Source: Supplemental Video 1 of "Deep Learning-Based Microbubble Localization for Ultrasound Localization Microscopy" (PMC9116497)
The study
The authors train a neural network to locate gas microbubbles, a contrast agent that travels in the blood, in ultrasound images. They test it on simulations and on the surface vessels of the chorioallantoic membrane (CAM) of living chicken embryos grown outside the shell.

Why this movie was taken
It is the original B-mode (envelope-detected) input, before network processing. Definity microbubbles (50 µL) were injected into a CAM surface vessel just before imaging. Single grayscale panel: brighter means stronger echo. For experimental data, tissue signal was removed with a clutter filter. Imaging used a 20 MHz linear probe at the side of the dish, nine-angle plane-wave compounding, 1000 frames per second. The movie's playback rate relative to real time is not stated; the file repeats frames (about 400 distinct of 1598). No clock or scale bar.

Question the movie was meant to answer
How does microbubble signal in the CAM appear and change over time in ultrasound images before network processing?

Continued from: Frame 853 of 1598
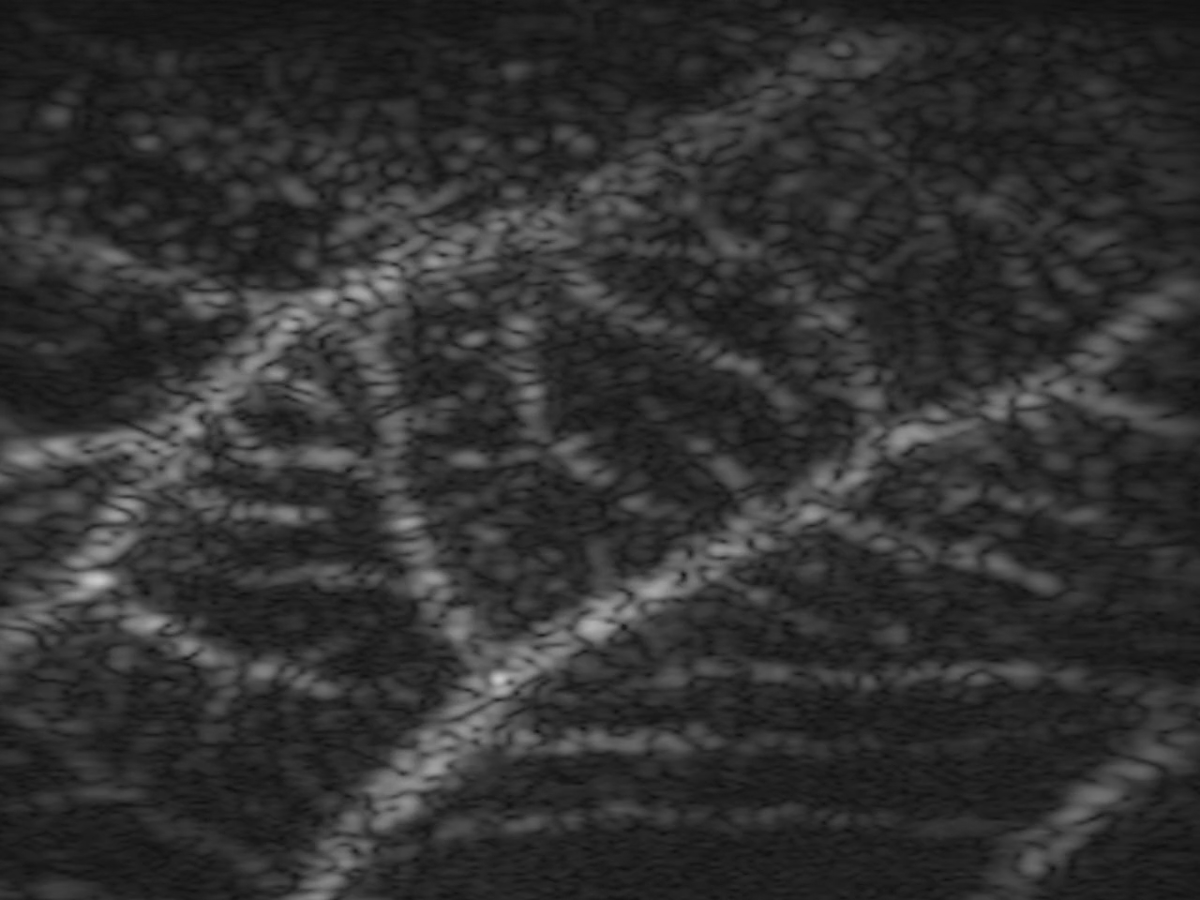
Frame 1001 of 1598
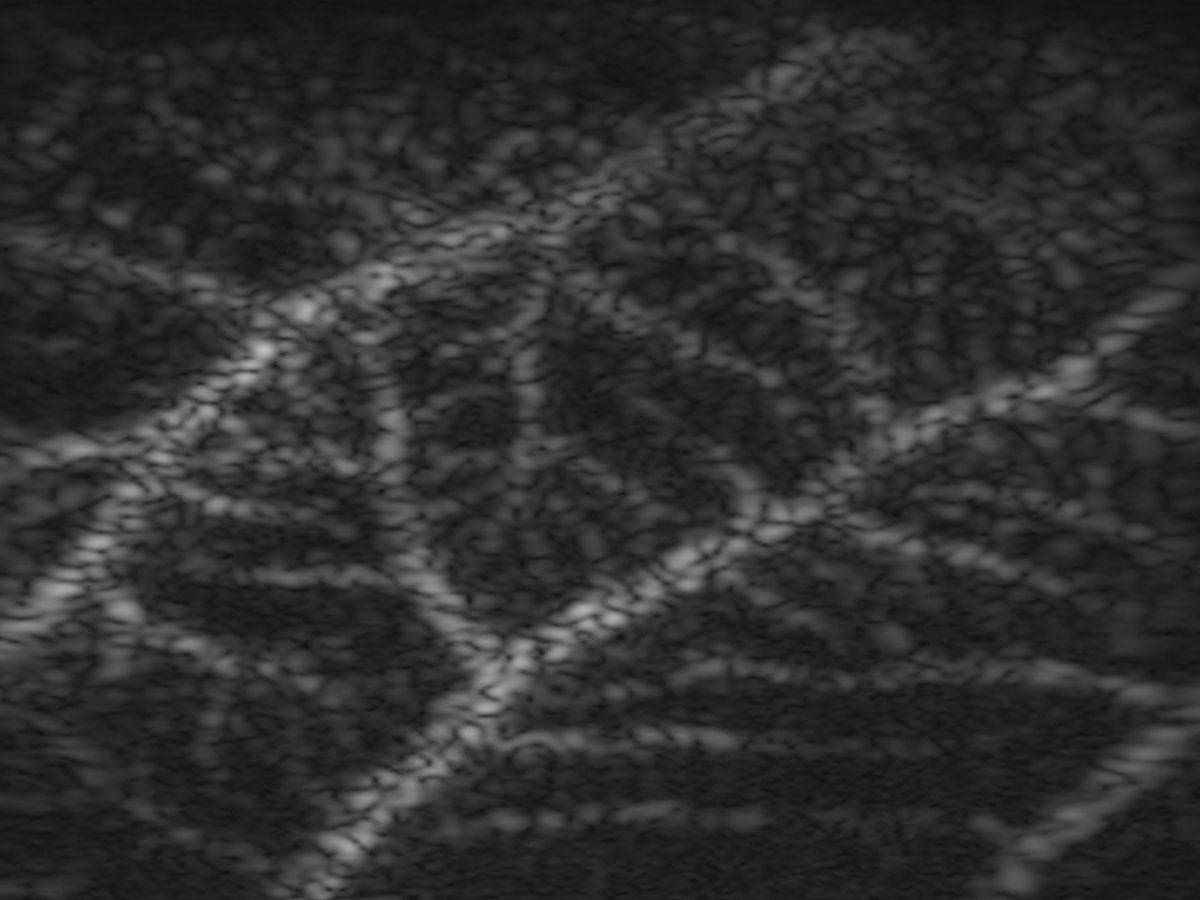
Flow slows from its peak to a little under half that speed as the second beat runs down, and the alternating twigs hold across the interval. The middle twig beside the connecting branch still starts at the upper trunk, stops short, and carries bubbles outward; its deeper neighbour joins the branch and carries bubbles into it. Farther along, a curved vessel becomes more continuous, rooted on the lower trunk and fading before the upper one, and its bubbles move toward the lower trunk, as in a venous tributary. The oblique twig beside it is rooted the other way.

The pattern also appears below the lower trunk. The shallowest of three long side vessels joins the corner vessel and fades toward the trunk, and its bubbles move away from the corner vessel; the middle one is rooted on the lower trunk and its bubbles run into it. The corner vessel is therefore probably an artery like the upper trunk, sending blood toward the same vein.

The curved vessel near the connecting branch again stops short of the lower trunk, so it is more likely an upper-trunk twig. Faded tips could still be vessels leaving the imaged slice.

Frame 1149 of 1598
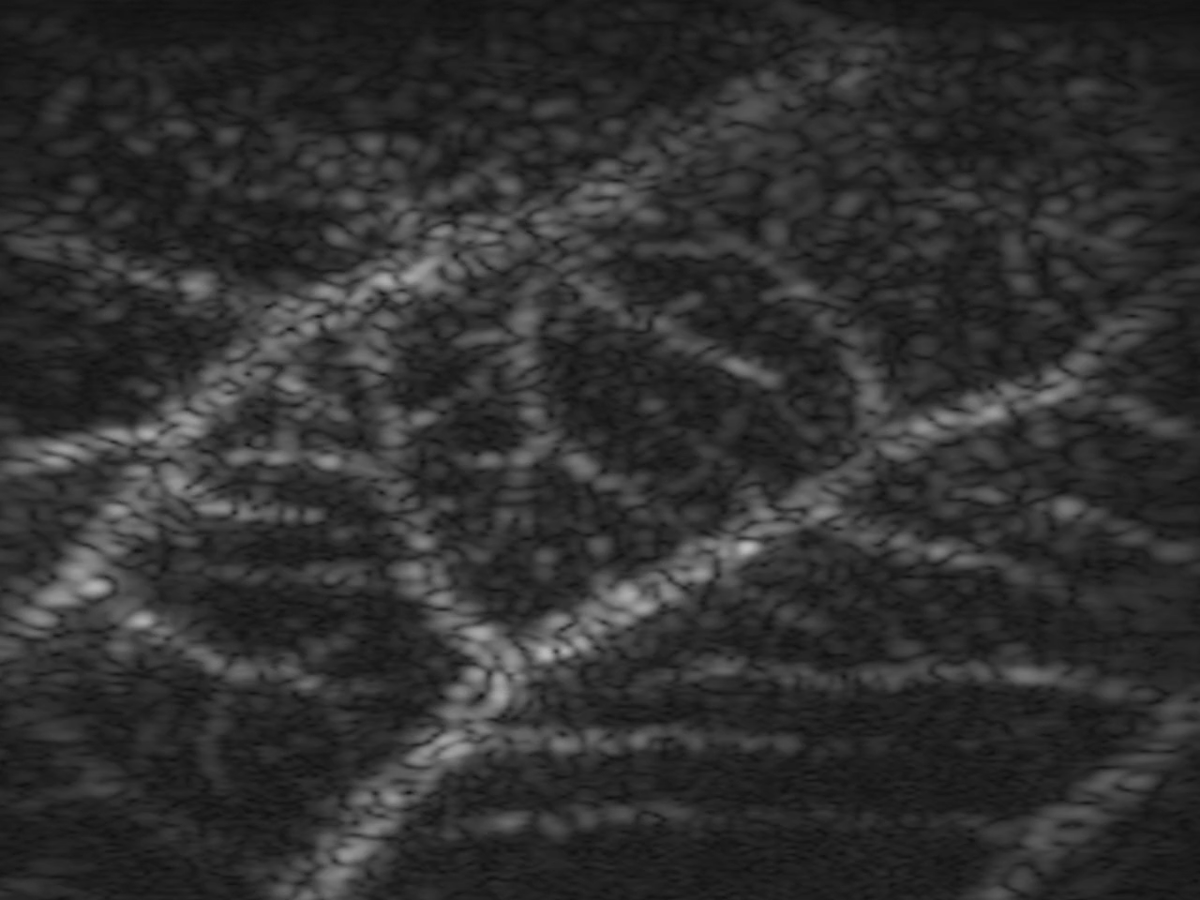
The circulation passes through another slow phase and a third surge: bubbles in the fine vessels are slowest around frame 1040, then about twice as fast by the end. This upstroke again comes about 400 frames after the last, so the rhythm is regular, as expected of a heartbeat.

The alternation beside the connecting branch now extends to three neighbouring twigs. The shallowest, patchy before, becomes a beaded line that joins the branch early in the interval, stays traceable and weakens just short of the upper trunk; its bubbles drift into the branch. The middle twig still starts at that trunk, carries bubbles outward and stops short of the branch. The deepest fades, but its remaining echoes lie toward the branch. Two venous twigs on either side of an arterial one would produce this, with unresolved capillaries probably carrying blood between their tips.

One vessel fits less neatly. The curved vessel rooted on the lower trunk now traces almost to the upper one. Its bubbles flow toward the lower trunk, which suits a venous tributary but also an artery-to-vein bridge.

The branch's upper half breaks up late, probably from bubble spacing and interference, while both trunks stay supplied.

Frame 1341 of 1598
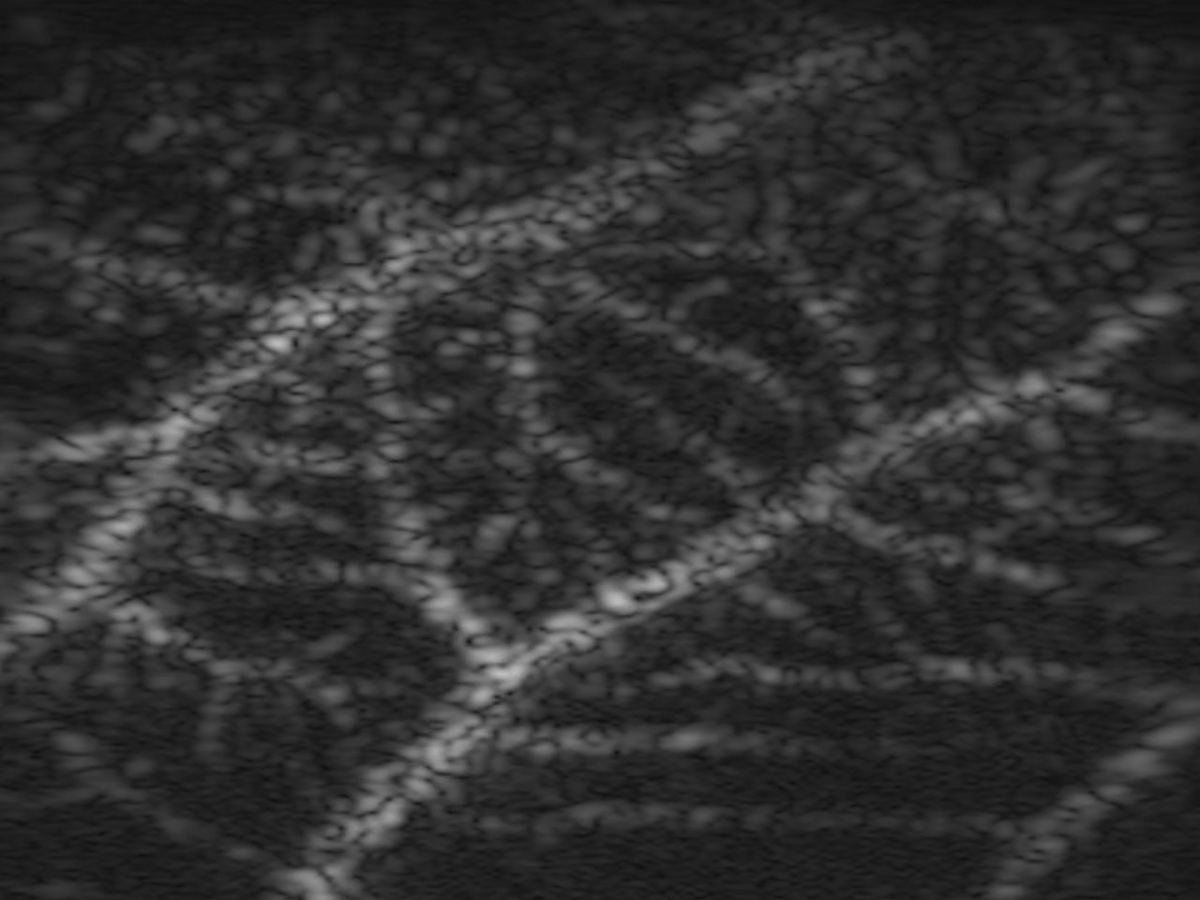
The third surge peaks around frame 1200 and then declines to about two-thirds of that speed by the end, again with a faster rise than fall. Bubbles in arterial and venous twigs quicken and slow together, so the pulse is still strong enough after the capillaries to be seen on the venous side.

The alternating roots now extend across the space beyond the connecting branch. Between two twigs rooted on the upper trunk, a short twig joins the lower trunk and fades toward the upper one; it recurs several times, remains visible at the end, and its bubbles run into the lower trunk. Beside the branch, the deepest of the three twigs, which had faded, now repeatedly joins the branch, while its middle neighbour still starts at the upper trunk and stops short. This strengthens the case for interlocking arterial and venous trees, probably linked by unresolved capillaries.

The curved vessel rooted on the lower trunk traces nearly to the upper one for much of the interval, then ends as beads, so a complete bridge remains possible. The branch's upper half is patchy at the end, while the trunks show no sustained filling or emptying together over what is probably about 190 milliseconds.

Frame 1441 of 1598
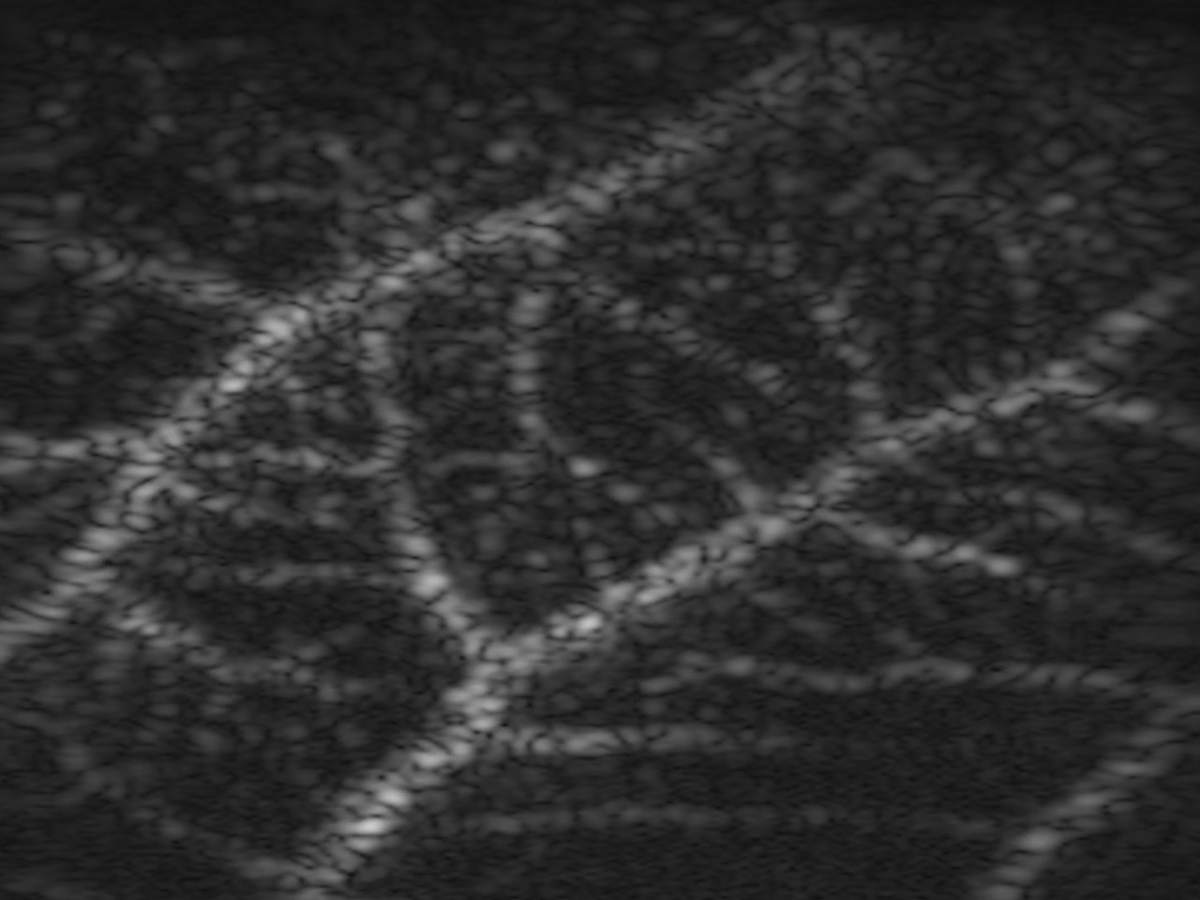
Flow falls to about half over this interval, the late, slow part of the third beat, while bubbles still fill the same vessels. A fall in speed without emptying shows that the heartbeat changes how fast bubbles move more than how many are present.

The alternating pattern now appears along the far part of the lower trunk. There, an oblique side vessel rooted on that trunk sharpens from beads into a nearly continuous line before fading deeper in the membrane; its bubbles move toward the trunk, as in a venous tributary. Its shallower neighbour recurs as a fainter line that ends short of the trunk and runs out of view. Its bubbles drift slowly in from out of view toward that blind-looking tip, so it is probably an arterial twig.

Between the trunks, the short twig ends brighter at its junction with the lower trunk, and the oblique twig from the upper trunk still fades short of it. The curved vessel again traces nearly to the upper trunk, so a bridge remains possible.

The connecting branch ends traceable throughout, whereas the fork near the upper trunk shows early and then loses its deeper twig. This probably reflects bubble spacing and interference, not vessel remodelling.

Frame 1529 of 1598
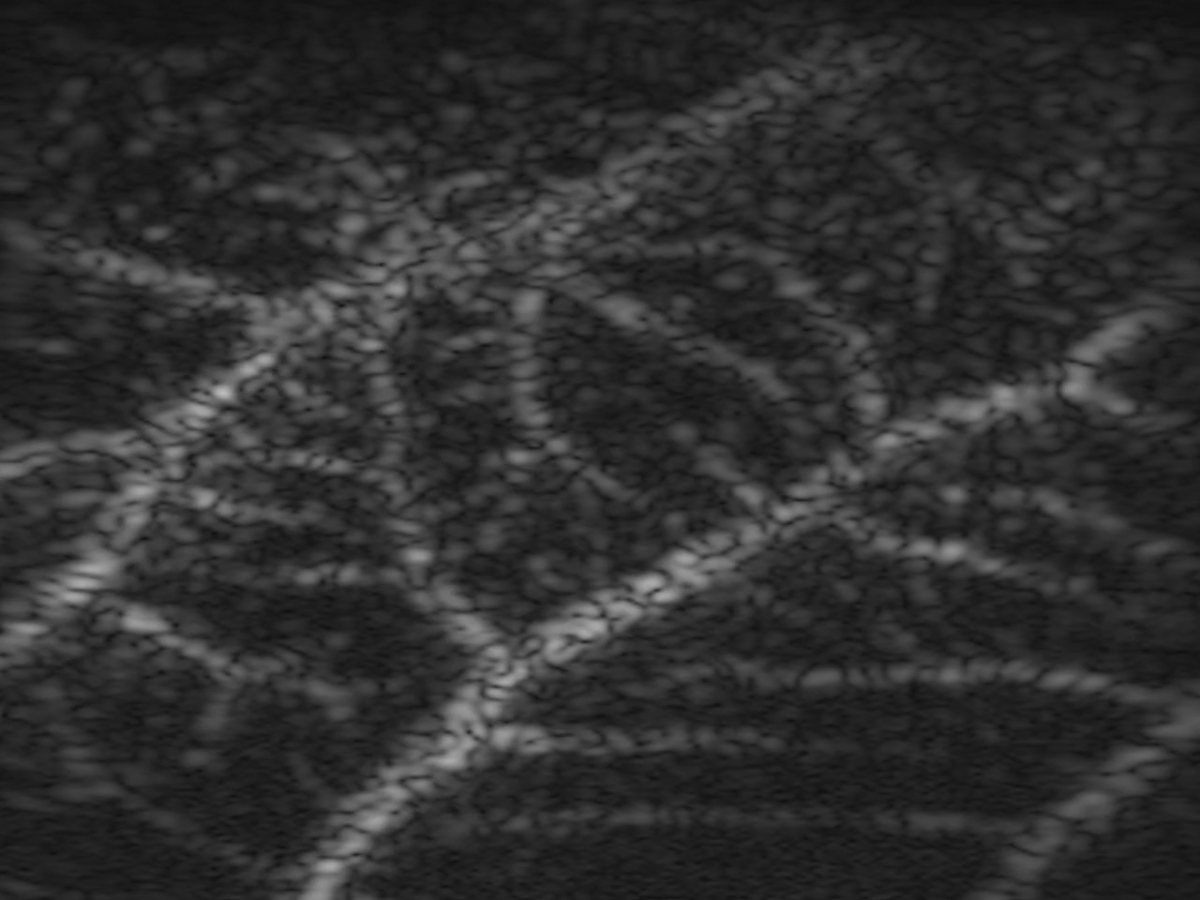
A fourth heartbeat probably arrives here. Bubbles in the fine vessels are slowest around frame 1450, then about three times faster by the end, with the upstroke once more about 400 frames after the previous one.

The alternating twigs hold between the trunks. The oblique twig sharpens into a nearly continuous line from the upper trunk and still stops short of the lower one, while the short twig near its tip remains rooted on the lower trunk and carries bubbles into it. This again fits interlocking arterial and venous twigs with unresolved capillaries between them.

The curved vessel is the stubborn exception: by the end it arches from the lower trunk back almost to the upper one. A true artery-to-vein bridge would bypass the capillaries, but its bubbles move slowly, and its tip could instead overlap an upper-trunk twig.

The fork's deeper twig returns midway and stays visible, as the connecting branch's upper half becomes thin and patchy. Such opposite changes fit local bubble arrangement and interference, rather than altered vessel calibre. The upper trunk also ends more diffuse near its middle, while the lower trunk stays strong.

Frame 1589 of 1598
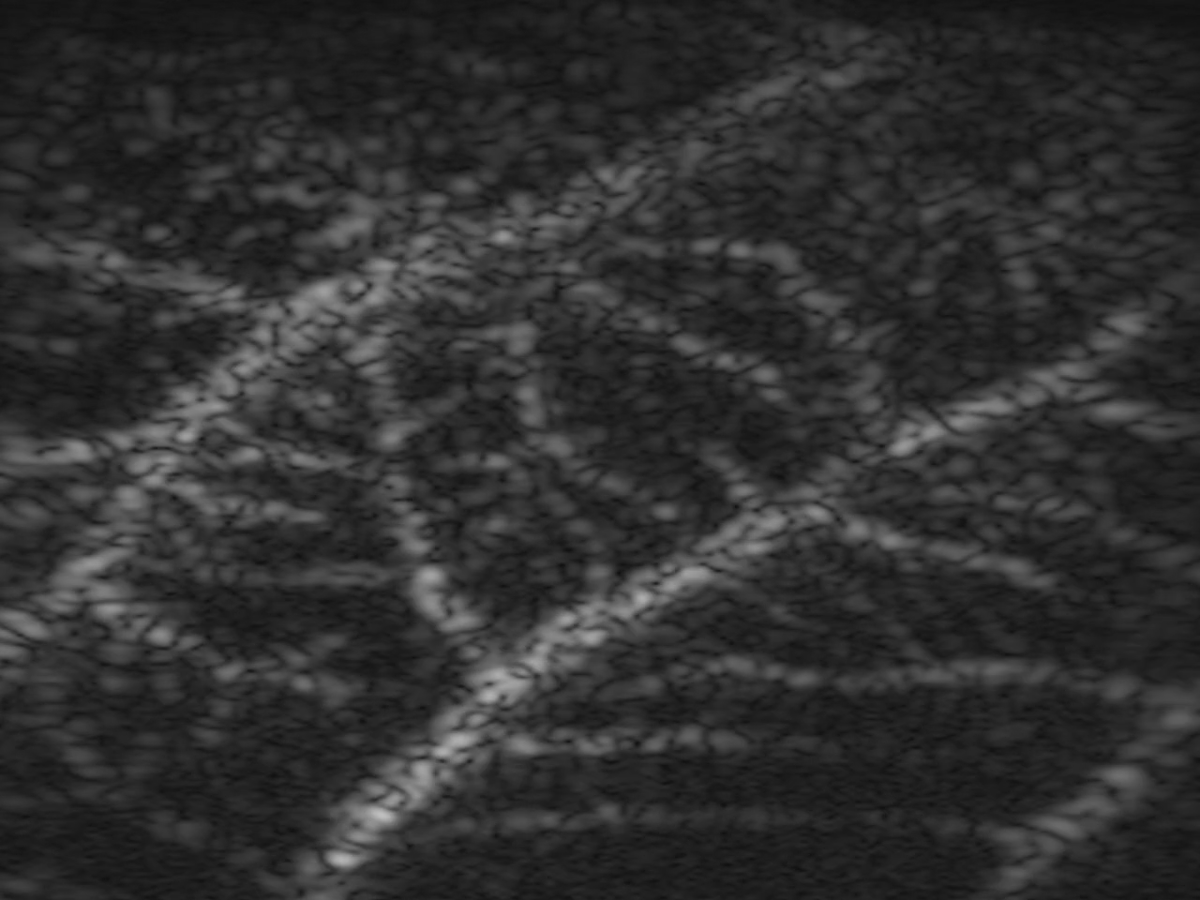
The fourth surge stays near its peak through this interval, so bubbles sweep quickly through both trees while most alternating roots hold. Beside the connecting branch, the middle twig still starts at the upper trunk and stops short, while the deepest joins the branch and thins toward that trunk. The shallowest briefly traces almost the whole way between trunk and branch; its bubbles move into the branch, so its tip may overlap an arterial twig, or it may form a small bridge.

The curved vessel loses its upper-trunk end, then regains it as its lower-trunk root breaks into beads. Such swaps fit local bubble arrangement and interference, and leave bridge versus overlap open.

By now the recording has covered about 1.6 seconds, if each frame is one acquisition, and four accelerations about 0.4 seconds apart, or roughly 150 beats per minute. The trunks never fill or empty together through these beats. Pulsatile flow is visible instead as the speed at which echoes slide, because brightness mainly reports bubble number and interference. Diverging flow from the upper trunk and converging flow into the lower one keep their identification as artery and vein.

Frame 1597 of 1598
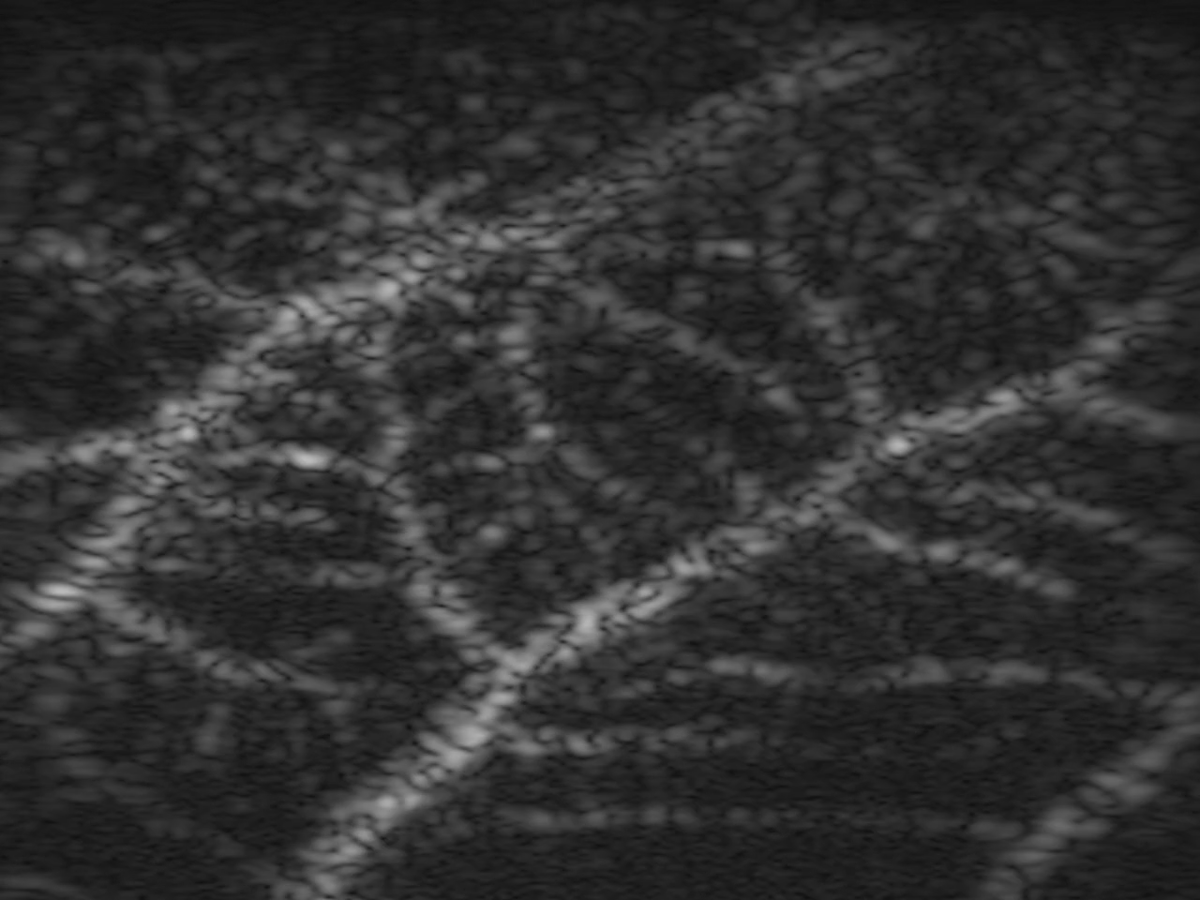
In these last eight frames, probably about eight milliseconds, flow remains fast and the network is unchanged, while bubbles in its fine vessels regroup slightly. The shallowest twig beside the connecting branch still traces almost from trunk to branch. One strong echo in it, probably a single bubble or small cluster, brightens and shifts a little way toward the branch, in the direction that twig's blood has been flowing. The small step is what ordinary flow in a fine vessel would give over so short a time and needs no lodged bubble. The trunk grain changes much more, as expected where blood moves several times faster.

The middle twig still stops short, and the deepest shrinks to its end at the branch, keeping the alternating roots. The curved vessel's lower-trunk root returns as its upper end thins, so bridge versus overlap stays open.

The recording supports interlocking trees: an artery above giving off twigs, a vein below collecting from the connecting branch and its neighbours, and capillaries too fine to resolve between them.

